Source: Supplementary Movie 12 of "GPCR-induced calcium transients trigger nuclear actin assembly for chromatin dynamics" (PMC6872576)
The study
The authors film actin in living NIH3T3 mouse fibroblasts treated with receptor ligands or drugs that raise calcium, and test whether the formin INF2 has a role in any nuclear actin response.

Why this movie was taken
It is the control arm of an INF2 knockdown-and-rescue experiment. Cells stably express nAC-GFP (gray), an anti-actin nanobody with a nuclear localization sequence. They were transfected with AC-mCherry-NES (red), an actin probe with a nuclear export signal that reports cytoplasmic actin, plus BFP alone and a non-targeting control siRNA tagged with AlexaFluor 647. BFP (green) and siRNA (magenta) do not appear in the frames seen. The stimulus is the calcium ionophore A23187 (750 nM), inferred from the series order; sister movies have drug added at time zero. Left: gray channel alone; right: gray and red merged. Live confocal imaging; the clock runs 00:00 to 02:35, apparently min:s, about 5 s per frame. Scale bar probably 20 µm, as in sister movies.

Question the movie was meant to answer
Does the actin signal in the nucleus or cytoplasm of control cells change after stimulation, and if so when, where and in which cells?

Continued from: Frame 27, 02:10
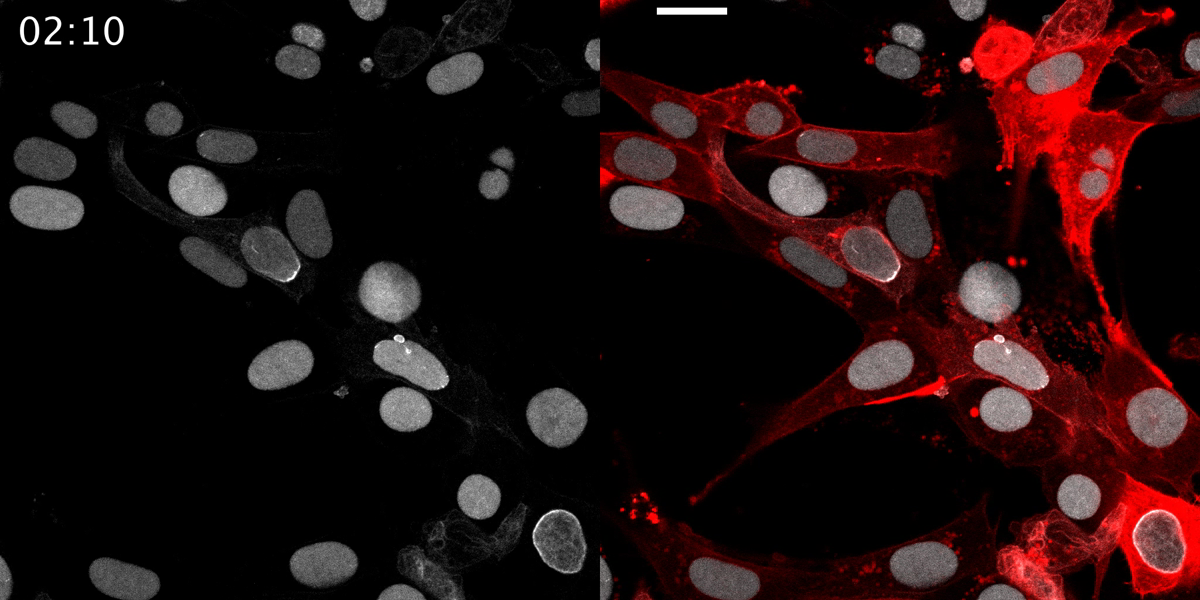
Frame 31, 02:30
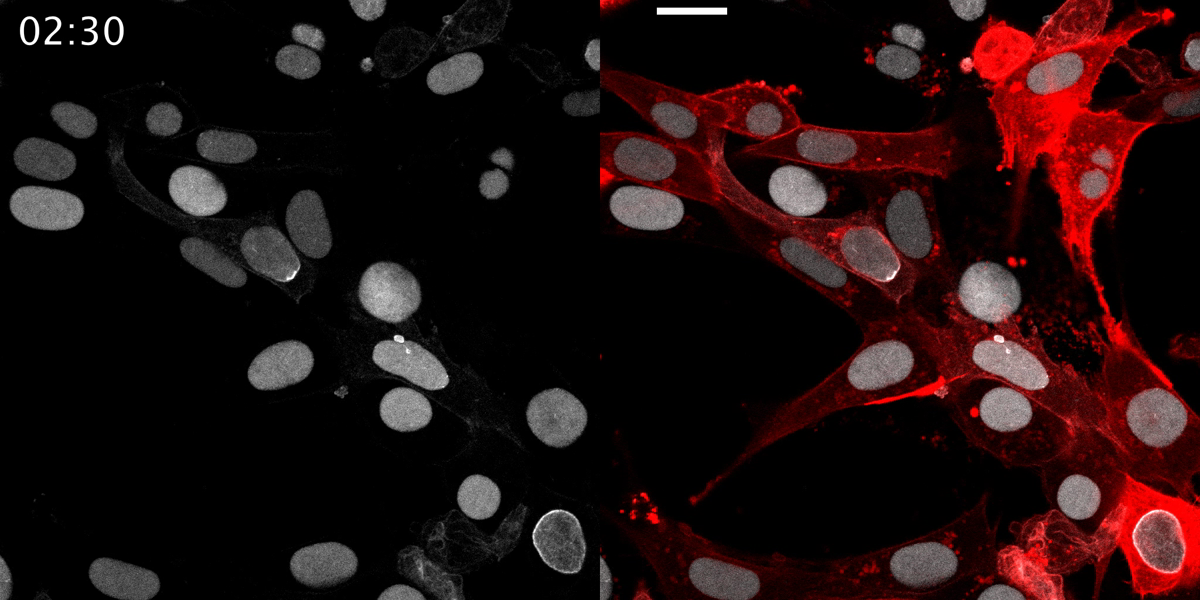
The responding nuclei keep dismantling their actin while the cortex partly rebuilds. The long upper cell's nucleus is now smooth, and the elongated nucleus has lost nearly all of its rim, keeping a smaller internal spot and a still brightening small body beside it. In the fibroblast with cortical nAC-GFP, the end arc shrinks toward a compact patch. The bright cell near the lower edge still holds an almost complete rim, slightly thinner, so cells differ in recovery as well as onset. Nucleation has probably waned, leaving the densest or most stable filaments until last.

In the paired-nuclei cell, the AC-mCherry-NES cuff around the nuclei dissolves while its edges stay bright and sharper. nAC-GFP also outlines some upper cells' borders again, though more weakly than before stimulation. Two probes thus support partial cortical recovery, perhaps as actin subunits become available again, although a slight focus change could contribute. At the edges of two cells near the lower edge, thin-walled round bulges stand out, probably blebs, where a weakened cortex would let membrane push outward. The large round nucleus never visibly responded.

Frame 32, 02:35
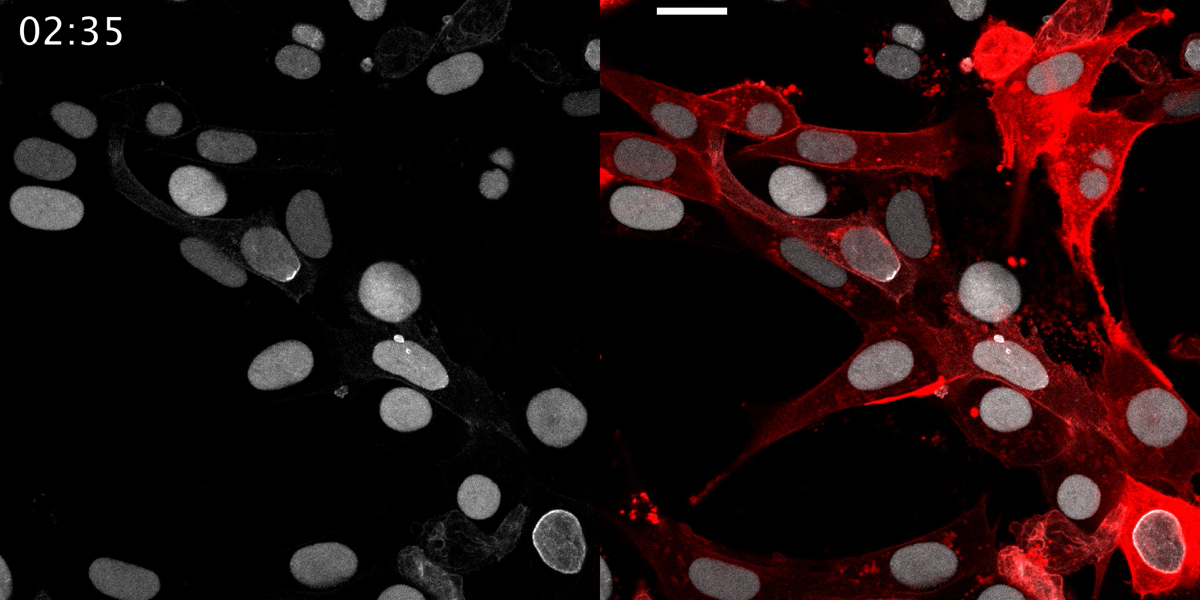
The fibroblasts change little in these last five seconds, so the movie ends with the nuclear actin response largely reversed but not finished. Most early responders' nuclei are smooth again. nAC-GFP still marks the compact end patch in the fibroblast with cortical nAC-GFP, traces at the lower tip of the elongated nucleus, and a nearly complete rim in the bright cell near the lower edge. The elongated nucleus's internal spot has become small, whereas the small body beside it is bright throughout rather than rimmed. If it is a micronucleus or bleb, probe or filaments may be trapped inside it and lost more slowly.

AC-mCherry-NES keeps its sharper cell edges, with no new step in cortical recovery, and the bulges at the cell margins remain. Overall, these control cells start assembling nuclear actin within about 15–20 seconds. Weak mottling fades after roughly half a minute, some rims thin from about 01:30, and the strongest outlast the movie. That fits transient calcium-driven nucleation; attributing it to INF2 requires the knockdown and rescue arms.

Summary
These fibroblasts answer a probable ionophore stimulus by briefly building actin inside many nuclei, chiefly along the envelope, while cytoplasmic actin shifts from cortex toward nucleus. nAC-GFP is smooth until about 00:10. At 00:15 the bright cell near the lower edge shows a rim, and by 00:20 other nuclei carry arcs, spots or granules. Interior mottling peaks around 00:30–00:40 and then fades, while the strongest rims keep building until about 01:30–01:45. Nucleoplasmic nAC-GFP falls as filaments form and rises as they dissolve, which argues against bleaching. By 02:35 most nuclei are smooth, but the bright cell keeps its rim. Rising calcium probably switches on nucleation, though neither calcium nor turnover is measured.

In cells outlined by cortical nAC-GFP, the edge line breaks up between 00:10 and 00:40. AC-mCherry-NES gathers around the paired nuclei from about 00:40, peaks at 01:10–01:30 and disperses by 02:30. Cortical recovery is only partial.

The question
The movie answers clearly for both compartments, more strongly for the nucleus. About 15 of 25 measurable nuclei become at least 30% more textured. Four respond most strongly: the elongated nucleus, the long upper cell, the fibroblast with cortical nAC-GFP and the bright cell near the lower edge. The large round nucleus never responds. Frames 00:00, 00:20, 00:40, 01:10, 01:50 and 02:35 show onset, peak mottling, strong rims and uneven reversal. Cytoplasmic change is a cortical loss plus a reversible perinuclear cuff. Focus drifts early, but unresponsive nuclei share that drift without gaining rims, and the cortical lines stay weakened after it settles. This control alone cannot show that INF2 is required. In the sister knockdown movie none of 35 nuclei measured the same way gain such texture, and in the rescue movie 5 of 20 do. One movie per arm supports a role for INF2 without proving it.

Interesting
Nuclear actin starts and persists at particular ends. In the fibroblast with cortical nAC-GFP, the end lit at 00:15 keeps a compact patch at 02:35. This could mark local nucleators or stable filaments; I am confident of the pattern, not the cause. Z-stacks with INF2 and lamin labels, and photobleaching of the patch, would test it.

The small body beside the elongated nucleus gains a rim at 00:20, then keeps brightening and fills in while the main rim fades. If it is a micronucleus or bleb, its envelope may handle actin or calcium differently; its identity is uncertain. DNA, lamin and nuclear-pore labels would help.

Cells near the lower edge that lost their cortical line grow looping strands by 01:10 and show rounded, thin-walled bulges at their margins from about 02:10. Blebbing through a weakened cortex is likely but not certain. Volumetric imaging with vehicle controls and myosin inhibition would test it.

